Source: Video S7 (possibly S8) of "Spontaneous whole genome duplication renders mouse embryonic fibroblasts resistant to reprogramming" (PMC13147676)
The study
The authors culture primary mouse embryonic fibroblasts (MEFs), some of which become binucleated with a doubled genome, and ask how genome doubling relates to reprogramming into induced pluripotent stem cells.

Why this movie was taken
It belongs to a long-term live-imaging series following individual mononucleated or binucleated MEFs; this one probably follows a binucleated cell, formed during the viral infection window. MEFs carry the Oct4-GFP (OG2) reporter (green, a sign of pluripotency) and receive retroviral Sox2, Klf4 and Oct4, then iCD1 reprogramming medium. H2B-mCherry (red/orange) marks nuclei. Fluorescence is overlaid on phase contrast (Incucyte, 10x objective). Single panel. The printed clock runs from 0d 3h to 9d 3h, about one frame per hour. Imaging began at the start of infection (day -2), so iCD1 should start about 2 days in. Scale bar 300 µm.

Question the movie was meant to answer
What happens to the tracked cell, its nuclei and any progeny during reprogramming, and does Oct4-GFP appear?

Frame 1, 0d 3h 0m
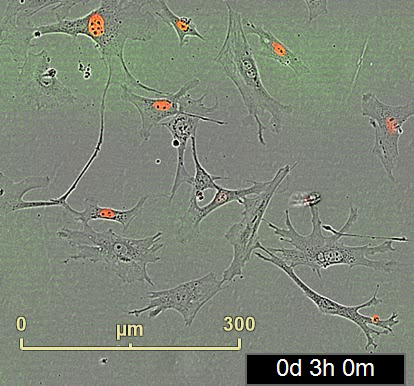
These are primary mouse embryonic fibroblasts, migratory connective-tissue cells that normally pull themselves along by adhesions and actin-driven protrusions and keep pluripotency genes such as Oct4 silenced. The experiment asks whether retroviral Sox2, Klf4 and Oct4 can overturn that identity, and whether a doubled genome changes the outcome. Conventional gammaretroviral vectors generally need mitosis to reach the chromosomes, so cells that divide during infection are the likeliest to gain the factors. A cell that copies its DNA but fails cytokinesis would end up binucleated; fusion could give the same result.

Three hours in, the cells are still plainly fibroblasts: sparse, flat and spindle-shaped or many-pointed, with long tails and few lasting contacts. H2B-mCherry marks chromatin in only some of them and at varying strength, leaving nucleoli as dark gaps, so many cells can be followed only by phase contrast. One unlabelled cell in the upper middle seems to hold two abutting nuclei, each with nucleoli, so some cells may already be binucleate; which cell is tracked is not yet clear. The faint GFP-channel haze extends over cell-free areas, so it is background and not Oct4 activation, as expected before the factors could have acted.

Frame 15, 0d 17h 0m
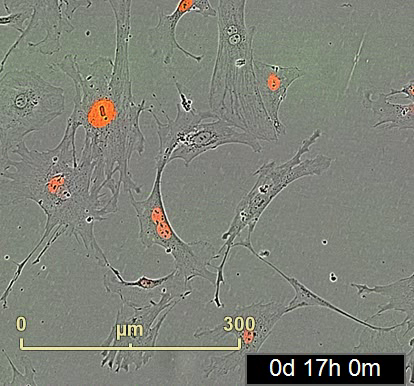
A labelled fibroblast near the centre of the field has become binucleate, most likely through a mitosis whose cytokinesis did not last, and it is the best candidate so far for the tracked cell. It crawled down from the upper middle with one visible H2B-mCherry nucleus through 8 h. At 9 h it is a small, refractile ball with compact, irregular H2B-mCherry, its former footprint empty, as expected of mitotic rounding. By 10 h it has respread as one body with two nuclei of matched size and brightness, still side by side at 17 h. No furrow is caught, so cytokinesis could have failed or reversed. An unlabelled neighbour touching it at 7-8 h cannot be followed afterwards, so fusion just before division remains possible.

The left-hand labelled cell takes another route. It crawls onto an unlabelled fibroblast, and from 14 h its bright nucleus abuts one almost without H2B-mCherry, which suggests fusion, or at least overlap.

The unlabelled cell suspected earlier now clearly contains two nuclei in one broad cytoplasm. The very large, bright nucleus at upper left, about 40 µm across, belongs to a cell that migrated in; it may be polyploid, but brightness also depends on transgene expression. No cell-associated Oct4-GFP appears, as expected before iCD1.

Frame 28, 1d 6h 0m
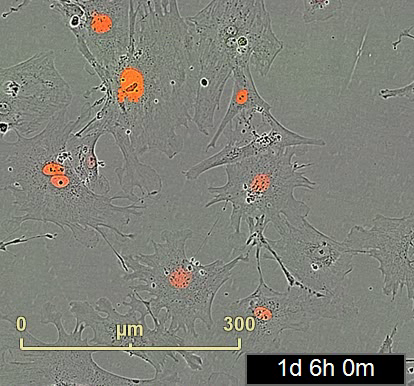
The tracked binucleate cell has divided, converting its two nuclei into two daughters with one nucleus each. It stayed binucleate through 1d 2h. At 1d 3h it had contracted into a refractile spindle, with retraction fibres across its former footprint, around a single compact H2B-mCherry mass. Both chromosome sets therefore seem to have gathered on one spindle, as is usual in other binucleate cells. By 1d 4h two compact masses lay about 60 µm apart, joined by a thin neck, and by 1d 5h the daughters had respread, each with one large, mottled nucleus. They are probably mononucleated tetraploids, but ploidy is not measured, and an unlabelled cell lying against the parent cannot be found afterwards, so fusion could have added a genome. The division comes about 18 h after the mitosis that made the cell binucleate, within the infection window, so it could permit retroviral integration.

The left-hand cell is most probably a fusion product. Its second nucleus carried about a tenth of its partner's H2B-mCherry at 17 h, half by 19 h and four-fifths by 1d 4h, as expected if histone made in one shared cytoplasm enters both. The giant nucleus has become lobed along one edge, suggesting an abnormal envelope. Oct4-GFP remains undetectable.

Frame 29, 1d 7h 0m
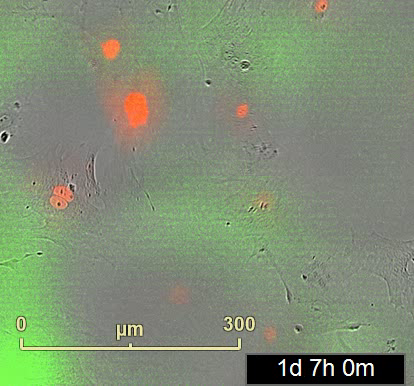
No cell has switched on Oct4-GFP here, although the GFP channel suddenly brightens. The glow spreads in broad patches across cells and bare substrate alike, strongest at one corner with no cell outline, so it is background. The cells also blur, and most nuclei shift the same way by roughly 20-30 µm, as if the plate had been handled, perhaps for another virus dose or medium change. The apparent loss of fibroblast outlines is therefore not rounding or death.

The two daughters still each show one H2B-mCherry nucleus, dimmer only because they are defocused, and remain apart, so their division still holds. The left-hand cell, which stays in focus, remains binucleate. Its nuclei, recognisable by their different nucleoli, now abut and have pivoted about each other by roughly 50-60°, a reminder that interphase nuclei are mobile, probably turned by microtubule motors and actin flow. The giant nucleus persists, but its lobes cannot be judged here.

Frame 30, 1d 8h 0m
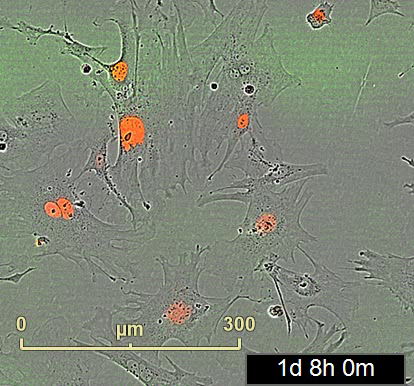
The fibroblasts are still attached and well spread, so the previous hour's blur was optical and the handling did not make them round up or die. Both presumed tetraploid daughters are now broad and flat with ruffled or pointed protrusions, each around a single large H2B-mCherry nucleus about 28 µm across. Their mottling is probably nucleoli and heterochromatin. They remain roughly 170 µm apart, with no sign of re-fusion, and have apparently returned to interphase.

The left-hand binucleate cell keeps both nuclei in one wide cytoplasm. The pair has turned by about another 60° and now lies side by side, showing that the turning is continuing. The unlabelled binucleate cell above also persists. The giant nucleus still has an irregular lower margin and encloses a dark gap, either a large nucleolus or an envelope infolding. At upper right, a small contracted cell with uneven H2B-mCherry may be dying or poorly attached.

The GFP-channel glow has fallen back to diffuse haze, confirming it was not Oct4 activation.

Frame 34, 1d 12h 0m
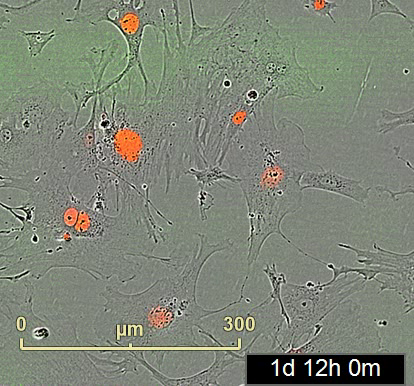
The two presumed tetraploid daughters are now in interphase migration, and neither has divided again or switched on Oct4-GFP. The upper one barely moved for two hours, then advanced about 30 µm per hour into space a spindle-shaped neighbour was vacating. It leaves long, thin tails, typical of a fibroblast front outrunning release of its rear adhesions. With its sister drifting the other way, their nuclei are now about 250 µm apart, each still single.

The giant nucleus is rotating and changing shape: its lobe swings from one lower side to the other, and the dark gap narrows, splits and is no longer visible. That favours a flexible envelope fold over a nucleolus. The left-hand pair stays abutted while turning more slowly, and a small H2B-mCherry body moves closer to it, possibly adherent or engulfed debris, or a micronucleus.

The contracted cell I thought might be dying has extended processes, so it is probably viable.

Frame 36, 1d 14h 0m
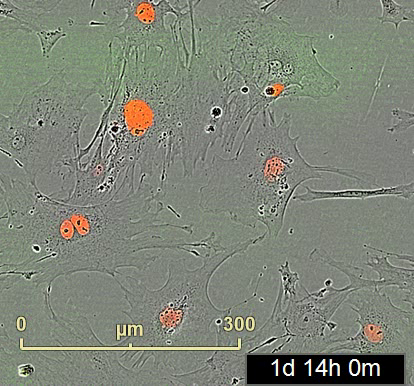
The upper presumed tetraploid daughter is repolarizing. It has pulled in the long tails beneath it and spread a broad lamella into the space beside it, so its nucleus has moved little and the sisters remain about 250 µm apart. Each daughter is still in interphase, with a single nucleus. This fits rear adhesions finally releasing while actin builds a new front.

The left-hand pair has turned about another 40°. The small H2B-mCherry body beside it vanished within an hour, making debris likelier than a micronucleus. The giant nucleus travels about 35-40 µm, and its dark gap returns at the lower margin, again favouring a fold.

A small unlabelled cell below the giant cell also vanished within an hour, leaving compact refractile bodies nearby; it probably died or detached. The contracted labelled cell I called probably viable has gone too, after dark labelled clumps briefly appeared near the top edge, so its viability is uncertain again. There is still no convincing Oct4-GFP.

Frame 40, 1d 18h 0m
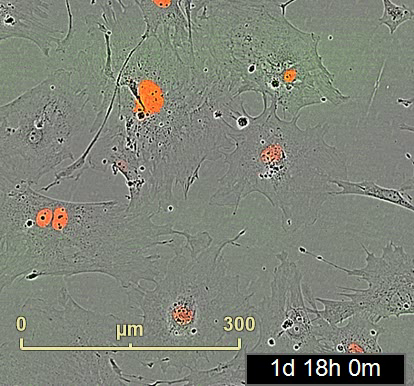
Both presumed tetraploid daughters remain spread in interphase, each with one H2B-mCherry nucleus. The upper one finishes repolarizing by drawing in its long right-hand tail and lower process and flattening into a fan. Its refractile vesicles gather from that process to beside the nucleus, probably lysosomes or lipid droplets carried inward by dynein. The sisters stay about 250 µm apart.

The left-hand pair has nearly stopped turning as a unit, but its right nucleus swings from lying flat to upright within the last hour, showing that nuclei sharing cytoplasm can turn separately. Near it, a faintly labelled cell withdraws its processes and shrinks around granular material; whether it is dying is unclear.

The dark structure crossing the giant nucleus now extends beyond its edge, beside a deep notch. I therefore overstated an envelope fold: cytoplasm or an overlying object pressing on the nucleus is equally possible.

Oct4-GFP still shows no convincing cell-associated rise, as expected before iCD1.

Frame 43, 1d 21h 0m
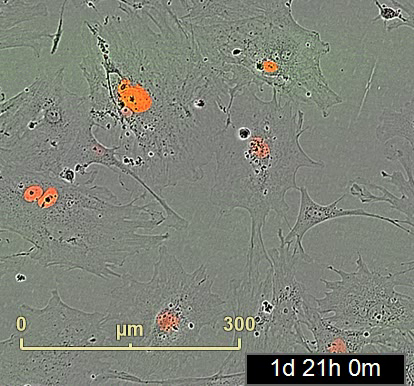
The upper presumed tetraploid daughter repolarizes again. Its nucleus first drifts toward its lower side, then turns back upward, while the cell draws out long, narrow processes below and its perinuclear vesicles string out toward them. These are probably trailing adhesions that release slowly. The sister shifts about 20 µm the other way, so they are now about 270 µm apart. Each still has one nucleus, with no sign of mitosis.

The faintly labelled cell I thought might be dying is viable: it respreads within an hour, sheds its association with the granular clumps, and grows a process roughly 100 µm long.

The long process beside the giant cell disappears by 20 h, leaving a compact body near its former lower end, so it probably tore or collapsed. The giant nucleus keeps a dark strand along its edge, with a new lobe and a dim H2B-mCherry body alongside, possibly a bleb, a micronucleus or debris. The left-hand cell remains binucleate. Oct4-GFP is still undetectable, and iCD1 is due soon.

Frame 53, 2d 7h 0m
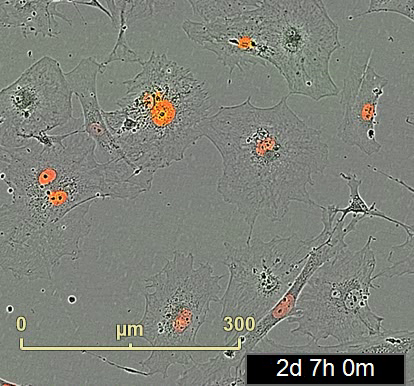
The two presumed tetraploid daughters have now gone about 26 h without dividing, each with one H2B-mCherry nucleus and still about 265 µm apart. Whether genome doubling itself stops the cycle is disputed: extra centrosomes can activate p53 (PMC5287111), yet primary human fibroblasts made binucleate without damage still entered S phase (PMC554097), and this lineage divided once after becoming binucleate. A long G1, factor stress or crowded-out growth signals would look the same. The upper daughter draws in its lower tail and flattens into a broad polygon, while its sister turns and drifts slightly.

The left-hand cell stays binucleate, but its nuclei pivot from side by side to stacked by 2d 2h, then separate from about 22 to 33 µm. Granules fill the gap, probably organelles around the microtubule-organizing center.

The dark strand sweeps across the giant nucleus and is gone by 2d 7h, so an overlying process is likelier than an envelope fold. The nucleus becomes rounder and smaller in outline, and the dim body stays with it throughout, favouring a micronucleus over debris.

iCD1 should just have started; Oct4-GFP remains undetectable, as expected this early.

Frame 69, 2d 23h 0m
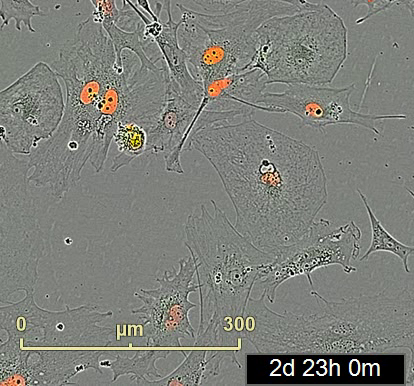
The giant, irregular-nucleus cell has collapsed and is probably dying, so its sudden signal in the Oct4-GFP channel is unlikely to be reprogramming. Between 2d 7h and 2d 12h its nucleus grew a narrow projection and its cytoplasm drew in. Within the next hour it became a compact granular ball ringed by retraction fibres, its green-channel signal doubled, and that signal now overlaps H2B-mCherry; it stays that way, almost immobile. Doubling in one hour together with collapse points to autofluorescence, or background concentrated by rounding, more than to Oct4 activation within hours of iCD1. The dim body beside the nucleus reached nearly 20 µm, so a nuclear fragment or small second nucleus fits better than my micronucleus.

The left-hand binucleate cell crawls about 100 µm upward after 2d 15h, trailing a long tail by 2d 20h and then respreading, with both nuclei carried together.

Neither presumed tetraploid daughter has visibly divided in roughly 42 h, and neither shows Oct4-GFP. The upper one gained a phase-bright vacuole beside its nucleus, possibly a swollen endosome or macropinosome, suggesting stress or uptake.

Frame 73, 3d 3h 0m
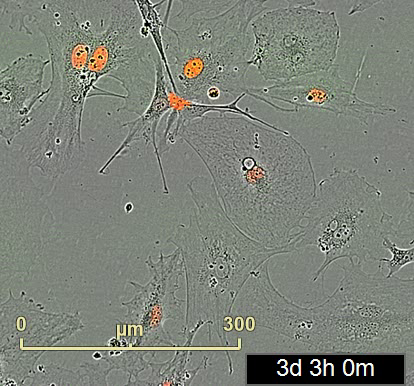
The collapsed giant cell has been cleared from the culture, and its green-channel signal has gone with it, which fits a dying cell rather than an Oct4-GFP founder. Its granular ball stayed intact through 3d 2h and vanished within the next hour. The field shifted slightly in that hour and haze rose over cells and bare substrate alike, so a medium change may have washed it off. A labelled round body now beside the upper labelled cell could be a fragment. Its loss shows that a process beneath it probably belonged to the living, faintly labelled neighbour, now narrowed and drawn out between long processes.

Beside that neighbour, a brightly labelled nucleus goes from elongated to heart-shaped to jagged. Squeezing by a contracting cell could explain this; early death is possible.

The left-hand binucleate cell carries both nuclei about 50 µm upward. Both presumed tetraploid daughters remain single-nucleated, undivided and without convincing Oct4-GFP; the upper one's vacuole persists.

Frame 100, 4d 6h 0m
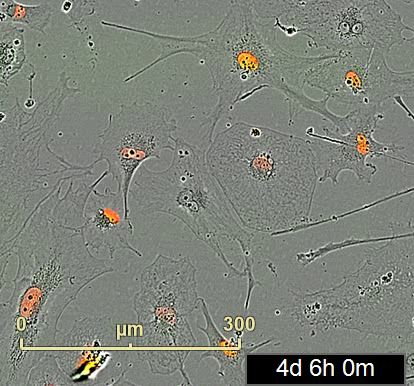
The left-hand binucleate cell has died. It was spread with both nuclei at 3d 7h, though granular material had gathered beneath them, and by 3d 9h it had collapsed into an elongated granular mass with overlapping green-channel and H2B-mCherry signal. As with the giant cell, that points to autofluorescence or rounding, not Oct4 activation. The remains barely moved through 4d 2h and were gone an hour later, when haze rises, so a medium change probably washed them off. Factor stress or p53 signalling could be responsible, but binucleation alone need not be: the unlabelled binucleate cell above survives.

Both presumed tetraploid daughters also survive, without visible division for about three days, so arrest becomes likelier. The lower one's nucleus, bean-shaped at 3d 3h, is deeply notched and two-lobed by 3d 12h, with granules filling the notch; the lobes look joined, so a distorted single nucleus is likelier than two. A granular, green-channel-positive body passed beside it at 3d 8-10h and could have pressed on it. The upper one's large vacuole had gone by 3d 7h, suggesting recoverable stress.

The cell with the jagged nucleus respread and migrated away from its neighbour, so my suggestion of early death was wrong. The thin, faintly labelled neighbour instead shrank to a compact body by 3d 17h and later disappeared, probably dying. No convincing Oct4-GFP appears.

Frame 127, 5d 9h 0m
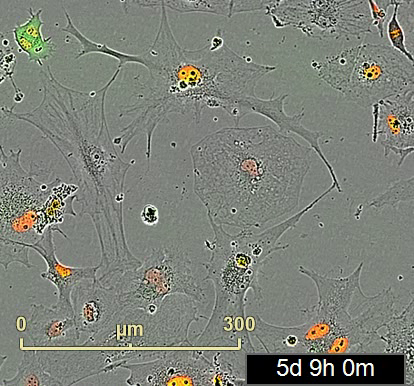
A small labelled fibroblast at the upper left is probably switching on Oct4-GFP, about three days after iCD1 should have begun. Its signal emerges around 4d 22h, fills the cytoplasm of a spread, process-bearing cell with one nucleus by 5d 0h, and has more than doubled by 5d 9h. Dying cells here gained signal as they rounded up, whereas this one brightens while flat, so reporter activation fits better; stress autofluorescence is not fully excluded. The cell becomes a round, refractile ball at 5d 4h-5d 5h and respreads by 5d 6h as one body with two nuclei, probably a mitosis without lasting cytokinesis. Reporter onset therefore came before its binucleation.

It did not come from the presumed tetraploid sisters. Both remain broad and GFP-negative, with no division seen in four days, though they are now only about 200 µm apart; the lower one's nucleus is still two-lobed.

At lower left, a small labelled cell rounds at 5d 2h and leaves two separate small nuclei an hour later, so some labelled cells still divide. A brightly labelled binucleate cell enters by 4d 19h, and its abutting nuclei separate without visible division. A contracted, branching cell near the upper sister respreads by 5d 5h, so contraction there was not death.

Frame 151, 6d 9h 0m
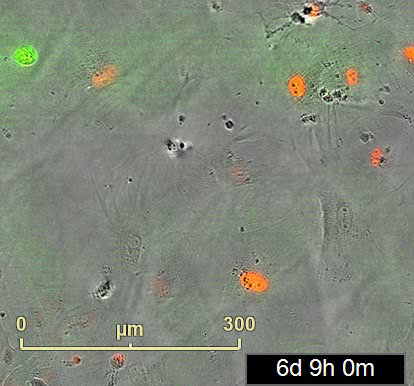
The Oct4-GFP cell brightens further while still spread, then collapses, so probable reporter activation has not led to a colony. Its two nuclei share one body, and signal across its flat cytoplasm rises to a peak at 5d 20h, about twice the level of the two cells that died earlier. Rounding cannot explain a rise in a spread cell, so autofluorescence is now less likely. By 5d 21h it had contracted into a spiky mass, and from 6d 0h it is a dimmer, granular ball that does not respread. Eight hours is long for ordinary mitosis, so death or mitotic arrest is likely, and no neighbours join it. Its brighter signal at 6d 9h coincides with haze and defocus after probable handling, so it does not show stronger Oct4 expression.

The labelled cells at lower left are multiplying. A pair of daughters is separating at 5d 21h, about 18 h after the earlier division, another rounded pair appears an hour later, and several pale nuclei lie close together by 6d 8h. Arrivals from outside may add to them.

Both presumed tetraploid sisters persist without convincing GFP, about five days after their division.

Below them, a vacuolated cell migrates away carrying a round, doubly fluorescent body, probably a corpse it had bound or engulfed. The body is gone at 6d 9h, while a spread cell with an unlabelled nucleus remains there, so the carrier probably survived.

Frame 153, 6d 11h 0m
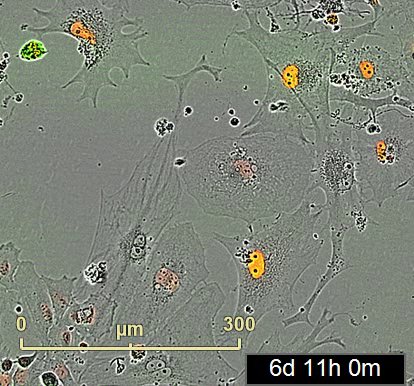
The binucleate Oct4-GFP cell looks increasingly like a dying cell. With focus restored, it is a compact, coarsely granular body whose GFP-channel signal overlaps H2B-mCherry, and it has not respread about 14 h after contracting. Because its signal built up while it was spread and moving, abortive Oct4 activation followed by death fits better than a glow produced by dying.

The labelled cell beside it behaves differently. A spiky star around a lobed nucleus at 6d 10h, it spreads a broad lamella within an hour while its nucleus shifts about 55 µm, so this contraction was reversible, probably through renewed actin protrusion and adhesion.

The presumed tetraploid sisters remain undivided without convincing GFP. Several large cells look flat and granular or vacuolated, which may reflect arrest or senescence. An unlabelled cell with long, probable stress fibres holds two abutting nuclei, so binucleation persists.

At lower left, the small, faintly labelled cells that have been dividing now pack closely. Early mesenchymal-to-epithelial transition is possible and is reported soon after transduction in iCD1 (PMC9027986), but crowding by proliferation could look the same, and they lack GFP.

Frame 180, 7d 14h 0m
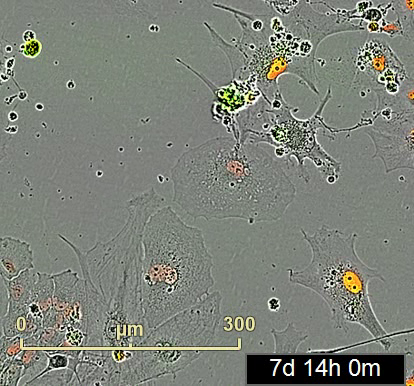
Neither presumed tetraploid sister is visibly reprogramming about five and a half days after iCD1 should have begun. Both stay broad, flat, GFP-negative and about 180 µm apart, with no division seen since the one on day 1. The lower sister's nucleus remains lobed, as it has been since day 3, possibly from nuclear-envelope distortion; separate nuclei cannot be excluded. Lasting arrest or senescence would fit.

The lower-left labelled cells, in contrast, have increased to about a dozen small nuclei in view, packed and polygonal with a smooth outer lamella. Proliferation, perhaps with arrivals from outside, explains the growth; the shape is consistent with but not proof of mesenchymal-to-epithelial transition, and they lack clear GFP.

The former Oct4-GFP cell has shrunk from a granular body roughly 35 µm across to a ball of about 24 µm, never respreading or founding a colony, so it is almost certainly dead. A refractile, green-channel-positive mass appears above the upper sister at 7d 8h, as haze rises, probably another corpse.

The stress-fibre cell pulls into a thread-like tail by 6d 20h, then spreads again. An unlabelled granular neighbour likewise rounds up by 7d 9h and partly respreads. A brightly labelled fibroblast migrates about 190 µm away, then turns back, so motility persists.

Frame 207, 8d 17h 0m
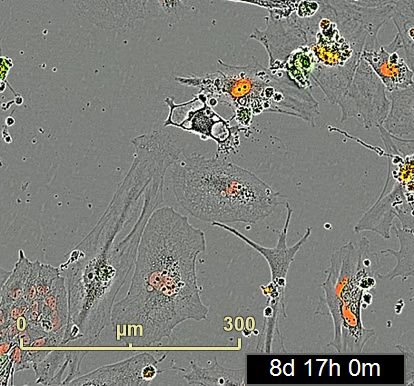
Neither presumed tetraploid sister is reprogramming almost seven days after iCD1 was due: both remain spread, undivided and without convincing Oct4-GFP. The upper one retracts its margins from about 170 to 145 µm across while granules gather around its nucleus, perhaps reflecting lysosome build-up or stress. The lower one's nucleus stays lobed, so persistent arrest with an abnormal envelope is still plausible.

The packed lower-left group keeps its dozen or so crowded nuclei. From about 8d 10h a soft GFP signal fills closely packed cells at its cut-off lower edge. It is cell-filling and not coarsely granular like the corpses, so it may be Oct4-GFP in a group lying mostly outside the field.

The green-channel corpse near the sisters is pulled onto a living labelled neighbour by 7d 19h, travels with it, then lies beside its nucleus by 8d 13h. Passive transport explains this signal better than Oct4 activation.

The brightly labelled fibroblast migrates about 300 µm upward, narrowing to a spindle at 8d 8h before respreading. The granular unlabelled cell instead rounds and develops large clear vacuoles, probably swollen endosomes or macropinosomes, and may be failing. At lower right, an arriving cell contracts and respreads with two elongated nuclear lobes, or two abutting nuclei, bent around granular material.

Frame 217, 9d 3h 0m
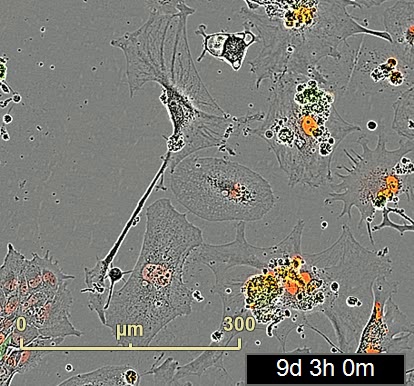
The movie ends with neither presumed tetraploid sister reprogrammed. Both are still spread, single-cell descendants of the day 1 division, without another visible division or convincing Oct4-GFP. A lasting arrest fits, though neither ploidy nor arrest was measured.

Around them, motile fibroblasts are probably gathering corpses. The brightly labelled cell contracts against a green-channel-positive mass by 8d 19h, then respreads with granular bodies around its nucleus. Another cell brings in a large, doubly fluorescent mass from below and spreads around it by 9d 3h. Engulfment or simple adhesion could explain both, so neither signal supports Oct4 activation.

The stress-fibre cell crawls about 250 µm upward, dragging a granular body and leaving a tail nearly 200 µm long where rear adhesions hold. The vacuolated cell I thought might be failing rounds up, then re-extends points, so it is probably viable but stressed.

The packed lower-left group stays epithelial-like. The GFP-channel signal at its cut-off edge strengthens around 8d 18-20h and is still present at 9d 3h, so it has lasted most of a day in what look like living, packed cells. Oct4-GFP activation there is plausible, but most of those cells lie outside the field and their ancestry is unknown.

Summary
Reprogramming asks Sox2, Klf4 and Oct4 to overturn fibroblast identity, and retroviral delivery generally requires mitosis. A labelled MEF with one H2B-mCherry nucleus at 8 h rounded into a refractile ball at 9 h and respread with two nuclei by 10 h, most likely a mitosis without lasting cytokinesis. At 1d 3h it contracted around one compact H2B-mCherry mass, and by 1d 5h it had become two separate daughters with one nucleus each. If both chromosome sets shared that spindle, these daughters are tetraploid. Neither visibly divided again through 9d 3h. They moved, then stayed broad and flat; the lower one's nucleus was lobed from about 3d 12h. Lasting arrest or senescence fits.

Other cells fared differently. The left-hand binucleate cell probably arose by fusion, because its second nucleus gained H2B-mCherry over about 12 h; it collapsed by 3d 9h and was gone at 4d 3h. The giant-nucleus cell collapsed at 2d 13h and was gone at 3d 3h. Labelled cells at lower left divided from 5d 2h, growing to about a dozen packed, epithelial-like cells by 7d 14h. Several fibroblasts stayed motile and gathered probable corpses.

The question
The movie answers partly. If the central cell is the intended one, it became binucleate (8–10 h), divided once into two mononucleated daughters (1d 3h–1d 5h), and both survived to 9d 3h without visible division, colony formation or convincing Oct4-GFP. Oct4-GFP probably did appear in another cell, at upper left: signal emerged around 4d 22h while it had one nucleus, continued rising after it rounded and respread as a binucleate cell (5d 4h–5d 6h), and peaked at 5d 20h. It then contracted at 5d 21h and died or arrested without a colony. Cell-filling GFP-channel signal at the edge of the lower-left group from about 8d 10h may be Oct4-GFP too, but those cells lie mostly outside the field and have no visible link to the sisters. Fusion with unlabelled neighbours of the central cell is not excluded, factor delivery, ploidy and arrest were not measured, and one lineage cannot show whether genome doubling helps or hinders reprogramming.

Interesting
First, binucleate cells seem to form here by two routes: rounding and respreading of one cell, and fusion of a labelled with an unlabelled cell, whose second nucleus rose from about a tenth to four-fifths of its partner's H2B-mCherry between 17 h and 1d 4h. I am fairly confident of both, though no furrow or membrane merger was seen. Mixing MEFs with two nuclear and membrane labels, imaged every few minutes, would separate the routes, which matters because fusion can join an infected and an uninfected genome.

Second, Oct4-GFP onset preceded binucleation in the upper-left cell, and the cell collapsed about a day later. Its signal rose while it was flat, to about twice that of the cells dying earlier, so activation is likelier than autofluorescence; corpses carried against living nuclei (7d 19h–9d 3h) could still mimic the reporter. Reporter-negative MEFs, spectral imaging and endogenous Oct4 or Nanog staining would test activation, and a caspase reporter would test abortive death.

Third, the sisters stopped dividing while labelled cells nearby multiplied. Genome doubling alone may not be the cause: primary human fibroblasts made binucleate without damage still entered S phase (PMC554097), although extra centrosomes can activate p53 (PMC5287111), and the sisters' parent did divide. Factor-induced senescence or low factor delivery would also fit. DNA-content measurement, EdU, p21 and senescence staining, p53 knockdown, and mononucleated controls carrying the same factors would separate these.

